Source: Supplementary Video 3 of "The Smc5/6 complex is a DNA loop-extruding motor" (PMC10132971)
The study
Smc5/6 is a ring-shaped ATPase complex related to cohesin and condensin. The authors purify it from budding yeast (Saccharomyces cerevisiae) and watch, outside cells, what it does to single DNA molecules in the presence of ATP.

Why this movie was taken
It images the protein and the DNA together. One 48.5-kbp phage lambda DNA is tethered by both ends to a passivated glass surface, stained with Sytox Orange, and pushed sideways by constant buffer flow across its axis. Smc5/6 carries Alexa 647 on a SNAP tag (on the Nse4 subunit); about 68% of complexes are labelled, and the dye can bleach. The two dyes are excited alternately, at 30 °C. Three panels: left, DNA, and middle, Smc5/6, both in false colour for intensity (blue low, red high); right, merge with DNA cyan and Smc5/6 red. The printed clock runs from 0.0 to 159.8 s, about 0.4 s per frame. Scale bar 2 µm. The authors added some text and arrows.

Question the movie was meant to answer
Where is labelled Smc5/6 relative to the DNA over time, and does the shape of the DNA change?

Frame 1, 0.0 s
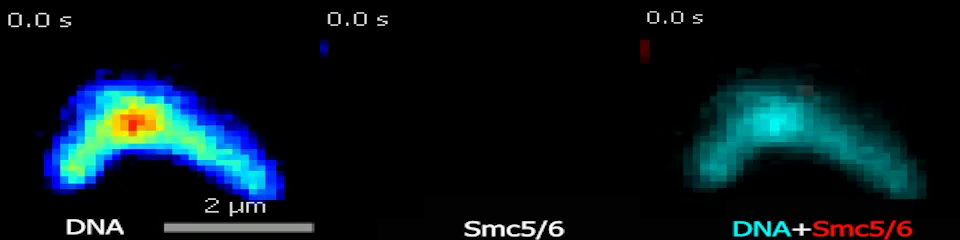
Smc5/6 is a genome-maintenance machine. Smc5 and Smc6 are long coiled-coil arms whose ATPase heads are bridged by the kleisin Nse4, closing a ring, and further Nse subunits help it bind DNA. Its relatives cohesin and condensin use ATP cycles to reel DNA into growing loops. Here purified complexes meet a single naked DNA, with no nucleosomes or other yeast proteins, so any lasting change in DNA shape that coincides with Nse4-linked dye can be tied to the complex.

The lambda DNA starts out very slack: its roughly 16 µm contour is held between anchors only about 2.5 µm apart, leaving plenty of low-tension DNA for a motor to gather. Flow bows it into one arc, with no separate loop or stem projecting from it. DNA is densest near the crest, where a flow-bowed polymer carries least tension and coils most, so slack is probably enough to explain this. One frame cannot exclude a small compacted cluster.

No labelled Smc5/6 is detectable on the DNA. About a third of complexes carry no dye, so an unseen one could already be bound. The test is whether a labelled complex arrives and DNA then collects where it sits.

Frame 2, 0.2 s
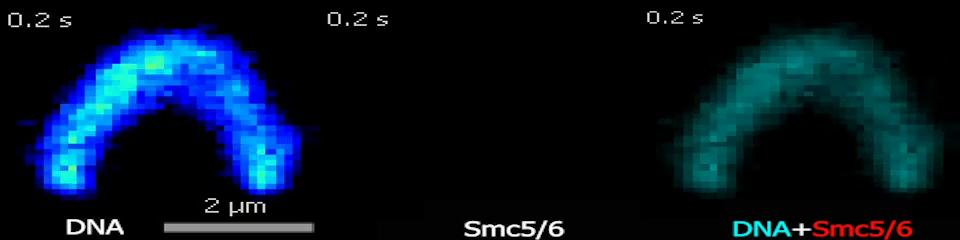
The DNA is rearranging as a loose, flow-bowed polymer, with no sign of a motor acting on it. Within 0.2 s the dense patch near the crest disperses, and the molecule opens into a taller, more even arc, its crest moving roughly 0.8 µm farther from the line between the anchors. Thermal motion and drag from the flow, perhaps with a small change in flow, are probably enough: slack lambda DNA reshapes itself in tenths of a second. SMC motors typically reel in about 1 kb per second, so one could gather only a few hundred base pairs in this time, far too little to explain the change.

The dispersal argues against the stable compacted cluster I left open earlier; the patch was more likely a passing coil. Still no labelled Smc5/6 appears on the DNA, so this arc is a useful baseline. A true loop should persist through such fluctuations and keep accumulating DNA at one site.

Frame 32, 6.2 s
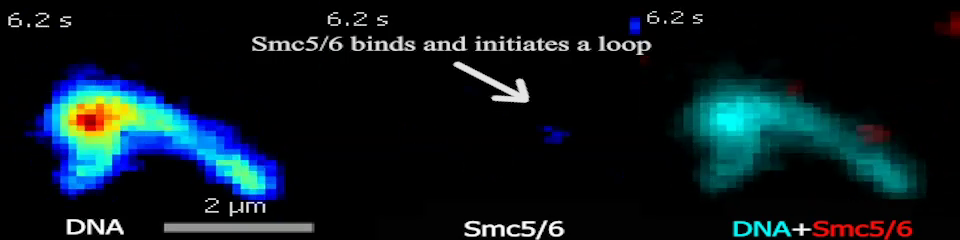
The DNA still behaves mainly as a slack, fluctuating polymer, and lasting Smc5/6-driven compaction is not yet established. Its crest condenses at about 3 s, thins almost to nothing a second later, becomes a continuous arc again, and by 6.2 s packs into the densest patch so far, above one anchor. Thermal coiling and drag could do this, and movement of the crest toward or away from the surface would also alter its brightness.

The authors mark binding and loop initiation from 2.4 s. At about 1 kb per second, typical of related SMC motors, a few kilobases could have been gathered since then, so a young loop may be hidden here. Labelled Nse4 is brief: most flashes are scattered, but between 0.6 and 3.6 s several fall within about 0.25 µm of one place near the crest, the brightest at 1.8 s. The crest swings past this place, leaving some flashes inside the arc, so a complex resting on the glass is likelier than one riding the DNA. The signal at 6.2 s lies on the opposite limb from the dense patch, so it does not identify Smc5/6 as its cause. An unlabelled complex could act unseen.

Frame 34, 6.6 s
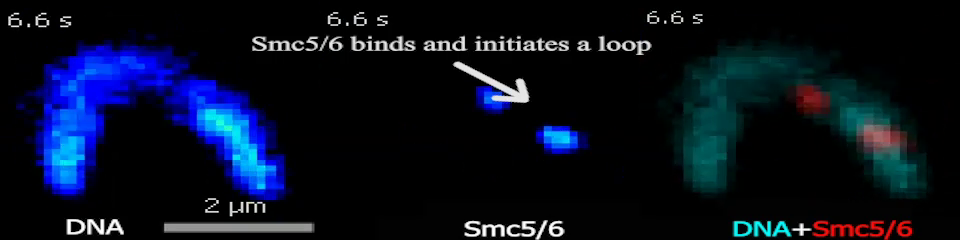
Smc5/6 has probably now bound the DNA. Labelled Nse4 brightens at the site of the earlier faint signal, about 0.8 µm from the nearer anchor, and is still there at 6.6 s, dimmer than at its 6.4 s peak but staying within roughly 0.2 µm. That makes noise, which I left open, unlikely. A complex stuck to the glass would also stay put, so the test is whether the signal follows the DNA when this limb moves.

The dense patch over the other anchor shifts to the crest and then disperses within 0.4 s, so it was probably a passing coil rather than a stable loop. The DNA under Smc5/6 is now among the densest, but mainly because the crest has thinned; this limb itself has not clearly gained DNA. At typical SMC speeds, only a few hundred base pairs could be reeled in over this interval, too few to see. A second Nse4 signal, by the thinned stretch between crest and limb, lies within about 0.2 µm of the recurring flashes of the first seconds, so it is probably the same complex on the glass rather than a newcomer.

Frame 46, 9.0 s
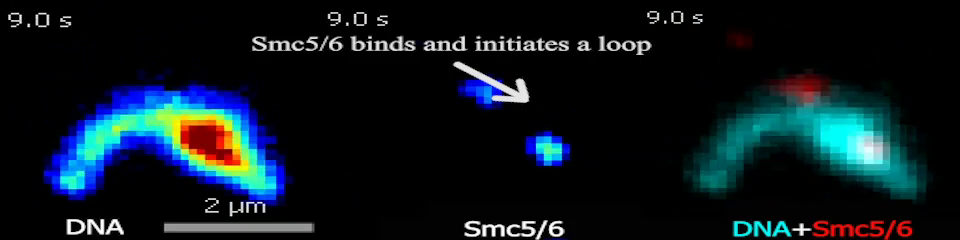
Smc5/6 has probably begun gathering DNA at its binding site. From 7.4 s the limb carrying labelled Nse4 holds a dense DNA patch that, unlike earlier coils, keeps reappearing there and is by far the densest region from 8.6 to 9.0 s, when the densest part of the molecule rises from about a third of its DNA signal to about half. Over those last moments the arc also flattens, as expected if a loop draws slack from it.

Labelled Nse4 is detected on this limb in every frame, though it nearly vanishes at 7.4 s. It shifts up to about 0.3 µm, roughly with the limb, which favours DNA binding over sticking to glass. At 9.0 s it lies on the anchor-side part of the patch, perhaps at a loop's base, though the loop is unresolved.

At about 1 kb per second, extrusion would add only some 2 kb in this interval, so coiling or movement toward the surface probably contributes to the brightening. Persistence is the next test. The signal by the crest at 9.0 s lies where the earlier crest flashes did, so it is probably the same complex on glass, blinking rather than passing.

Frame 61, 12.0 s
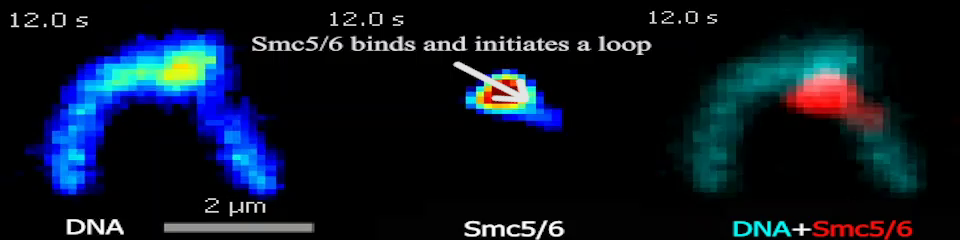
Smc5/6 is probably riding on a young, mobile loop. The dense DNA leaves the limb for the crest within 0.6 s, and labelled Nse4 leaves its old limb site and recurs within about 0.5 µm of the patch, which argues further against a binding site on the glass. Flow may have dragged a high-drag loop to the crest. Nse4 signals have flickered at one place there since the first seconds, so a complex on the glass could contribute some of the signal.

The patch holds about half of the DNA signal and stays compact until 11.4 s, far longer than earlier coils, then weakens as the arc rises again, so this slack uptake was partly reversible. By 12.0 s strong Nse4 signal lies about 0.3 µm to the anchor side of the remaining patch, although DNA motion between alternating exposures could produce this offset.

Labelled Nse4 also becomes roughly 1.7 times brighter than on the limb, from about 10 to 11 s. A second labelled complex may have joined: in the group's separate recordings, loop extrusion starts when one Smc5/6 meets another. Overlap with the glass-bound signal or movement in height is also possible.

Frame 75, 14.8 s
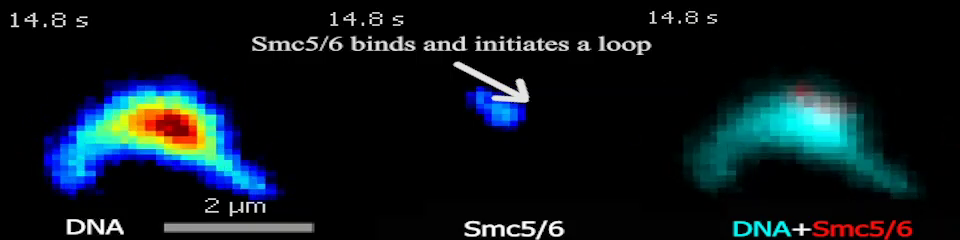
Smc5/6 probably still holds a young loop near the crest, but the loop has not clearly grown over these 3 s. Dense DNA keeps returning to this region, loosening at about 12.2, 12.8 and 13.4 s and re-tightening each time. At 13.0 s it is a compact, rounded knot with a thinned limb beside it, as expected if DNA is being gathered from neighbouring slack. The share of DNA packed there is no larger than at 10 s, so coiling or height changes probably drive the swings; up to 3 kb added at 1 kb per second could hide among them.

Labelled Nse4, present in every frame, stays within about 0.5 µm of the knot but changes sides: anchor side at 13.0 s, flow side at 13.4 s, overlapping at 14.4 s. These positions do not mark a resolved loop base. At 14.8 s Nse4 dims while the DNA brightens, which a shared movement in height does not easily explain; dye blinking or loss of one label is possible. The arc has flattened again, but earlier flattening reversed, so lasting slack uptake remains unproven.

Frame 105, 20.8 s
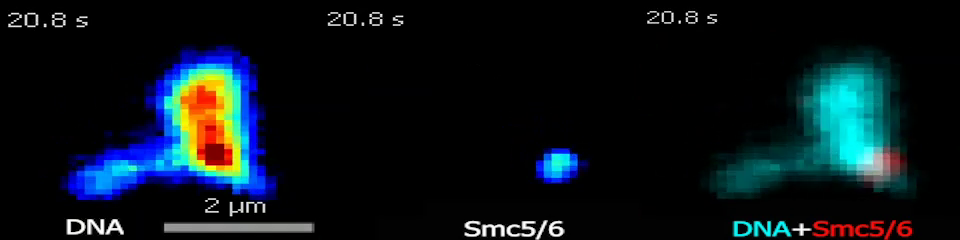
Smc5/6 now reels in enough slack to turn the arc into a true loop with two limbs. From 15.0 s the DNA is a knot with limbs that thin and straighten, and unlike earlier flattening this does not reverse. Labelled Nse4 sits mostly at the knot's anchor-side edge and travels about 1.3 µm, from the crest down toward the limb where it first bound, as the limbs are drawn in. By 20.8 s the captured DNA hangs downstream as a stem roughly 1.5 µm long; slack alone would more likely give an open bow.

The limbs' share of DNA signal falls from about a third at 18-19 s to about a quarter by 20 s, leaving some 35 kb in the loop if brightness tracks DNA content. That is more than 1 kb per second would supply since binding at 6.4 s, so uptake was probably faster, perhaps because two complexes pulled together, or brightness overstates the loop.

The knot's drawing-out into a stem after 18.8 s is partly unfolding of DNA already gathered. Nse4 dims from about 19 s, with no loss of loop. The faint flow-side signals at 17.8 and 18.8 s are soon lost.

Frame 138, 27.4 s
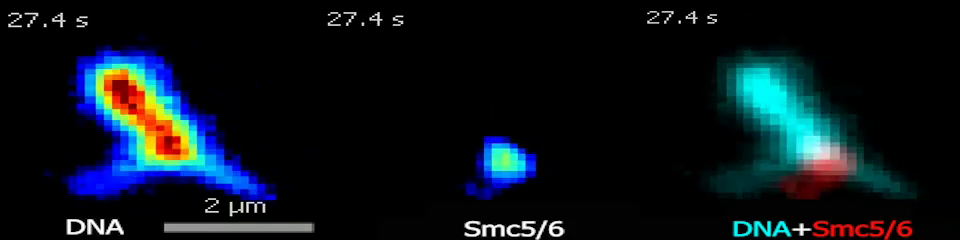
Smc5/6 is probably holding a stable loop together at its base, and growth has levelled off. About four fifths of the DNA signal lies in the loop throughout, and the limbs run almost straight to the anchors, so little slack remains to reel in. Flow unfolds the looped DNA into a stem, which recoils into a compact mass at 22.0 and 25.2 s but redraws within about a second each time, as a held loop would and a passing coil would not. At 27.4 s the stem is about 1.7 µm long, slightly longer than at 20.8 s, too small a difference to show growth.

Labelled Nse4 marks the foot in almost every frame, and both move about 0.6 µm away from the anchor beside its first binding site, mostly after 25.2 s. This further weakens glass sticking. The limb ahead dims and shortens while the one behind gains DNA and the loop's share stays level, so DNA or slack is probably passing between limbs.

Nse4 nearly vanishes at 23.0 s and is undetected at 25.2 s while the DNA stays bright; blinking or exchange with another complex could explain this. Faint extra signals on the stem and below the foot are probably transient.

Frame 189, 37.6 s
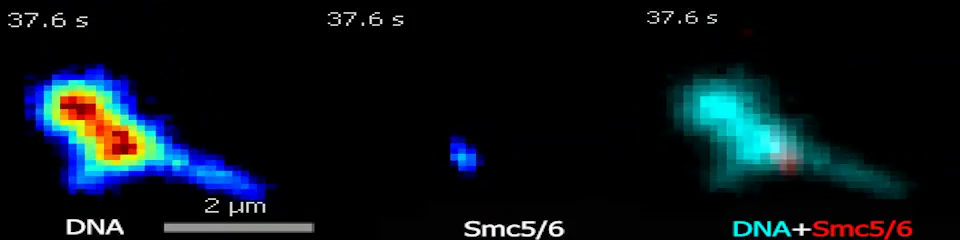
Smc5/6 still appears to clamp the base of a loop, and the base keeps moving in the same direction rather than the loop growing. The loop recoils into a dense mass at 29.2 s and redraws into a stem by the next frame. It reaches about 1.4 µm or more at 32.4-34.2 s, at times broad and dim while its foot stays bright, probably because the free end opens out and rises from the surface, then shortens and brightens by 37.6 s.

The foot and labelled Nse4 travel a further 0.7 µm away from the anchor beside the first binding site, so the base now lies nearer the opposite anchor. The limb ahead shrinks to roughly 6% of the DNA signal while the one behind grows to about 13%, and the loop keeps about four fifths. DNA is therefore passing from limb to limb: Smc5/6 may take in DNA on one side while some slips out on the other, or diffuse along with its loop, or slack may simply shift.

Nse4 is mostly weaker now, about half its level before 19 s or less, and fades repeatedly, but partly recovers at 36.0 s, so bleaching alone does not explain it.

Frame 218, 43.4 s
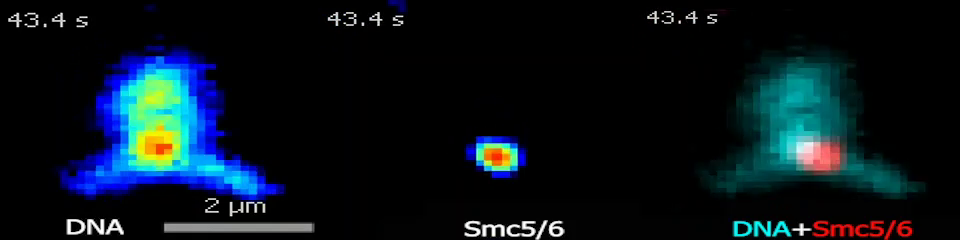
Smc5/6 still appears to hold the loop closed at its base, and that base now travels back toward the far anchor. The stem swings between an upright form with DNA densest at the free end, where tension is lowest and the polymer coils most (38.6, 39.6 and 40.4 s), and compact recoiled masses at 40.0 and 41.4 s. It opens broad and dim by 42.4 s; the far limb dims too, so DNA probably moved away from the surface rather than leaving the loop.

After two dark frames, labelled Nse4 returns at 39.4 s about twice as bright as in the preceding 10 s and stays so, while the loop's DNA hardly changes. A fresh labelled complex may have joined or replaced the dim one, or a dye left a dim state; the loop itself did not need the change.

Between 41.4 and 43.4 s the foot and labelled Nse4 move together by about 0.5 µm, to roughly midway between the anchors, evidence that Smc5/6 rides on the DNA. The near limb lengthens as the far one shortens, so the earlier shift was not lasting intake from the near side. Smc5/6 may be exchanging DNA between limbs, or slack may be redistributing. A huge signal passing at 41.6 s is probably an aggregate, and the streak beyond the foot at 42.4 s may be another complex passing.

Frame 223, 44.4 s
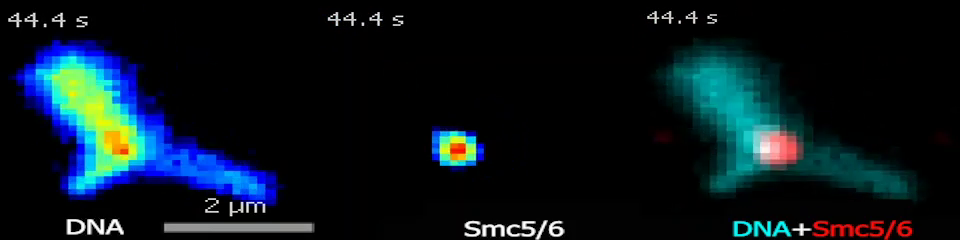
Smc5/6 still appears to hold the loop's base, while the held loop swings and stretches beyond it. The stem tilts and evens out at 43.6 s, then DNA gathers farther along it. At 44.0 s it is drawn out to at least 1.7 µm, with DNA densest at the free end, recoils within 0.2 s, then extends obliquely by 44.4 s with the base densest. These fast reversals are probably thermal motion and drag acting on already captured DNA, not extrusion or release.

The base and labelled Nse4 drift together by about 0.3-0.5 µm from midway toward one anchor, adding to the evidence that the complex rides on DNA. One limb shortens as the other lengthens, so this is again better read as slack redistribution, or exchange of DNA between limbs, than as net loop growth.

Nse4 dims from 43.8 to 44.2 s and recovers in place, which permanent bleaching cannot explain. The faint signal beside the stem at 43.6 s lies within about 0.2 µm of others seen there since 42.4 s, close to where crest signals flickered in the first seconds, so it is probably a complex or sticky site on the glass; the one at 44.0 s is a brief encounter or noise.

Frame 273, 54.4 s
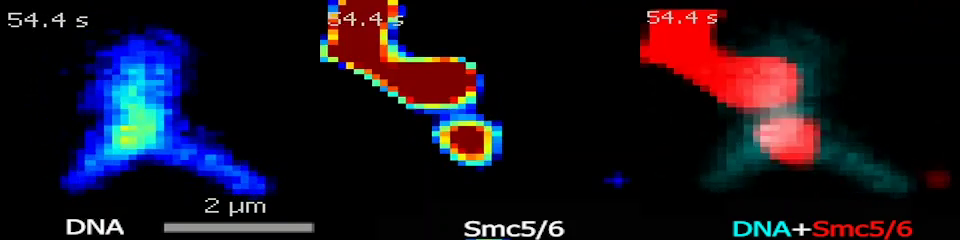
Smc5/6 still holds a loop closed at its base, but the loop shows no growth over these 10 s: it keeps about three quarters of the DNA signal. At 1 kb per second an active motor would add about 10 kb, nearly all the DNA left in the limbs, so extrusion has very probably stalled. The limbs already run nearly straight to the anchors, leaving little slack; in simulations of SMC motors on DNA with fixed ends, tension builds as the loop grows until extrusion stalls without the loop reversing (PMC9122525).

The captured DNA keeps swinging: it stretches obliquely at 49.4 s, collapses into a dense mass at 50.0 s and again by 52.8 s, then opens into a dim upright stem. The base and labelled Nse4 shift together by about 0.5 µm toward the near anchor by 49.4 s and return by 54.4 s.

A second Nse4 signal beside the loop recurs at one spot throughout while the stem swings away, and close to where crest signals flickered in the first seconds, so it is probably stuck to glass. Both signals brighten together at 52.8 s, arguing against recruitment at the base alone. The huge Nse4-channel signal at 54.4 s has no DNA counterpart and is probably a passing aggregate.

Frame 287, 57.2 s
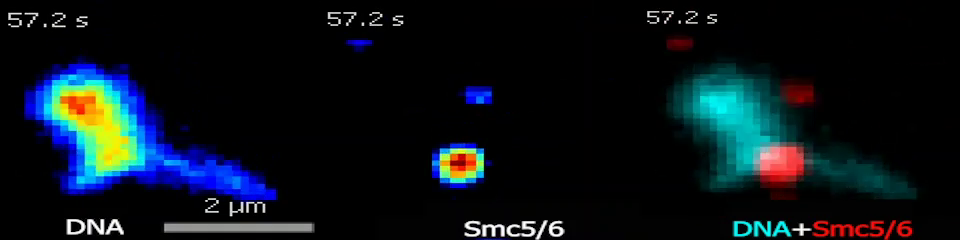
Smc5/6 still keeps the loop closed at its base, and the looped DNA rearranges without clear growth. The stem fades at 54.8 s, brightens at its free end by 55.4 s, dims again, then is dense along its whole length at 56.8 s before tilting over the limb to the nearer anchor. Extrusion at 1 kb per second could add at most about 3 kb, and the swings reverse within a second, so coiling and movement toward or away from the surface better explain them. Stem length when drawn out stays much the same.

After 55.8 s the base and labelled Nse4 shift together by roughly 0.3 µm toward the nearer anchor. Nse4 is weak from 56.6 to 57.0 s, whether the DNA is dim or bright, then recovers by 57.2 s. It does not follow DNA brightness, which favours blinking or exchange over a shared height change.

The huge signal vanishes by 54.8 s with the loop intact, supporting a passing aggregate. The faint spot beside the loop keeps fading in and out at one place as the stem swings away, so it is probably stuck to glass.

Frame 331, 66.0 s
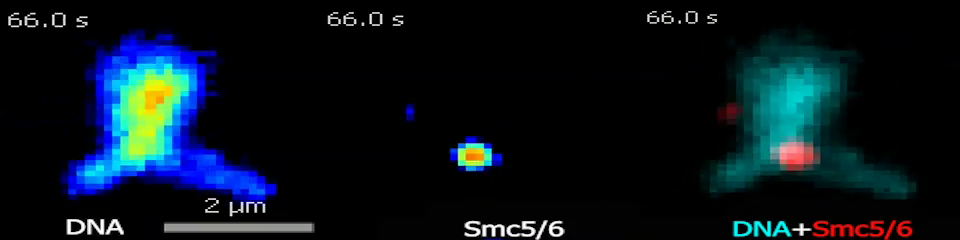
Smc5/6 still keeps the loop closed at its base, but over nearly 9 s the loop does not clearly grow. The stem keeps about the same drawn-out length and the loop about three quarters of the DNA signal, although a motor at 1 kb per second could add almost 9 kb. This supports stalling, or uptake balanced by slippage. The captured DNA recoils toward the base at 60.2 s, packs densely at the free end by 61.6 s, then dims and tilts at 63.0 s before standing upright again.

From 63.0 to 66.0 s the base and labelled Nse4 travel together by about 0.4 µm toward the far anchor, and the near limb lengthens. DNA may be passing between limbs through the complex, or slack may be shifting.

Nse4 flickers without following DNA brightness: it is weak at 61.6 s, when DNA is bright, and weakest at 64.0 s, when DNA is dim, recovering within about half a second. That argues against a shared height change and for blinking. The group reports that Smc5/6 extrudes as pairs (PMC13167486), so one label blinking in a pair is possible.

Another huge signal overlaps the stem's tip at 61.6 s and is gone by 63.0 s, probably a passing aggregate; the loop survives it.

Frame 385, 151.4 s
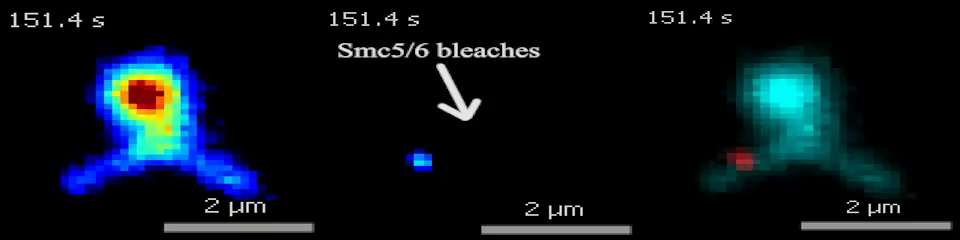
Smc5/6 probably still clamps the loop's base, but its dye has now gone dark. From 66 to 73 s labelled Nse4 keeps following the foot of the stem as it shifts by roughly 0.4 µm and back. The clock then skips from 73.4 to 148.2 s, where the same arrangement is seen with a stem of perhaps 1.8-1.9 µm, only slightly longer than before, and an unchanged share of DNA in the loop. At 1 kb per second, that 75 s gap would exceed the whole 48.5 kb DNA, so extrusion has very probably stalled, although events in the gap are unseen.

Nse4 is still bright at the foot at 150.6 s, weak at 150.8 s and gone from 151.0 s, which the authors mark as bleaching. Such a near-single-step loss fits one dye better than a cluster. The stem still stands at 151.4 s, with captured DNA packed at its free end. A released loop should reopen into an arc within about a second, so loss of dye, rather than of the protein, fits better. Blinking, or an unlabelled partner holding on, remains possible; lasting darkness with the loop intact would support bleaching.

A second Nse4 signal by one limb has been there since 148.2 s, before the foot went dark, so it is a separate complex rather than the clamp displaced.

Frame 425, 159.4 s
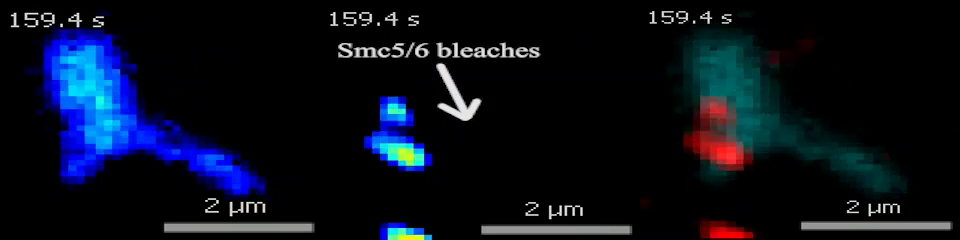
Smc5/6 probably still holds the loop's base even though its label stays dark. The stem persists for 8 s after the dye loss, with almost no labelled Nse4 at its foot until the last second, whereas released DNA should reopen into an arc within about a second. This strengthens bleaching over protein loss, though an unlabelled partner could be holding on. In the group's other recordings too, the DNA cluster outlasts its Smc5/6 signal.

The loop swings, dims and re-brightens, but its length and its share of the DNA, about three quarters, hardly change, although 1 kb per second would add 8 kb, so extrusion probably remains stalled. By 159.4 s the base has slid about 0.6 µm toward one anchor, shortening that limb and lengthening the other, which suggests slack redistribution or slippage rather than net growth.

Nse4 signals now overlap the foot, but they recur by this limb in roughly three quarters of the frames since 151.4 s, keeping to one small region while the stem moves. They therefore come from another complex on the glass or limb that the stem has reached, not from a re-lit clamp. The huge signal crossing the foot at 154.0 s is probably an aggregate.

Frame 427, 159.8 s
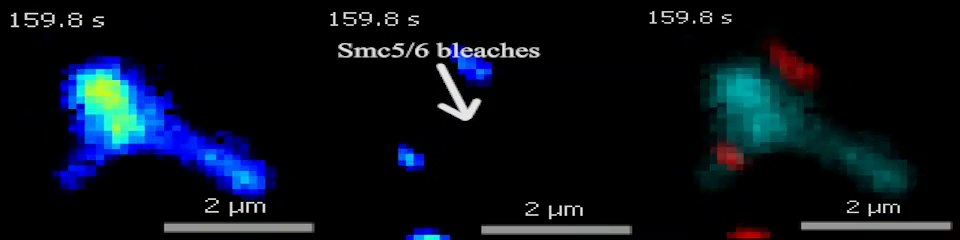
Smc5/6 probably still clamps the loop as the movie ends, more than 8 s after its own dye went dark. The captured DNA recoils toward its base within 0.2 s, shortening the stem from about 1.6 to 1.2 µm and brightening it as the polymer coils more densely. A motor at 1 kb per second could move only about 400 bp in this interval, so this is elastic recoil under changing drag, not extrusion or release, and the loop does not reopen into an arc.

The base then shifts about 0.2 µm toward the far anchor, while the remaining Nse4 signal stays near its old place and ends up on the near limb, some 0.4 µm from the foot. This supports a separate complex on glass or limb rather than a re-lit clamp. The long, bright Nse4 streak at 159.6 s, mostly off the DNA, is probably a passing aggregate.

Loop persistence is well supported, but an unlabelled partner cannot be excluded.

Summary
Smc5/6, an ATP-driven ring related to cohesin and condensin, probably captures slack DNA and reels it into a loop, holding the loop closed at its base. At 0.0 s the DNA is one flow-bowed arc without detectable labelled Smc5/6. Labelled Nse4 settles on one limb at 6.4 s, and by 9.0 s dense DNA gathers there, then moves with it to the crest. Until about 14 s the arc can partly re-form. From 15 to 21 s it does not: the limbs thin and straighten, and the base moves about 1.3 µm down from the crest.

By about 21 s roughly three quarters or more of the DNA signal lies in the loop, which flow draws into a stem with Nse4 at its foot. Through 73 s the stem recoils and redraws within about a second, and its foot shifts along the DNA without loop growth. Little slack remains in the limbs, so extrusion has very probably stalled or is balanced by slippage. Events between 73.4 and 148.2 s are not shown. Nse4 goes dark at the foot at 150.8-151.0 s, yet the loop lasts to 159.8 s, favouring bleaching over release.

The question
The movie answers both parts, the second more clearly. DNA shape changes from an open arc (0.0 s) to a stem with two limbs (20.8, 37.6, 57.2 s). Labelled Smc5/6 sits at or near the stem's foot in nearly every frame from 20.8 to 73.4 s, best seen at 57.2 s, and moves with it, for example at 41.4-43.4 s, so it rides on DNA rather than glass. Other Nse4 signals, one near the original crest and one by a limb after 148.2 s, keep their place while DNA moves and are probably on the glass.

Its position during initiation is less certain: at 9.0 s it overlaps the dense DNA, but no loop base is resolved. The movie does not directly show a motor step, ATP dependence or the number of complexes. At 159.8 s the remaining spot on the near limb is probably another complex, so the clamp itself is unseen.

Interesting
1. The loop's base wanders along the DNA. Between about 22 and 40 s it crosses roughly 1.5 µm from one anchor's side to the other's; later excursions are about 0.5 µm. One limb gains DNA as the other loses it while the loop's share stays nearly level. Smc5/6 may exchange DNA between limbs or slip, or slack may simply shift. The movement is clear, its cause uncertain. Removing ATP after loop formation while tracking loop and limbs would test this.

2. The loop stops growing about 15 s after binding although it survives far longer. The limbs are then nearly straight, so tension may stall the motor while its grip persists. I am fairly confident that growth stops, less so of the cause. Varying anchor spacing and measuring growth and lifetime would separate stalling from holding.

3. Nse4 brightness at the base changes in stages: it rises around 10 s, dims from about 19 s, then doubles abruptly at 39.4 s and stays high until its loss. It does not track DNA brightness. Blinking explains brief dips; exchange or arrival of a partner could explain the lasting changes, and the group reports that Smc5/6 extrudes as pairs (PMC13167486). Confidence in exchange is low because bright signals are clipped. Two-colour complexes, step-bleaching counts and washing out free protein would distinguish these, and would show whether an unlabelled partner holds the loop after dye loss.

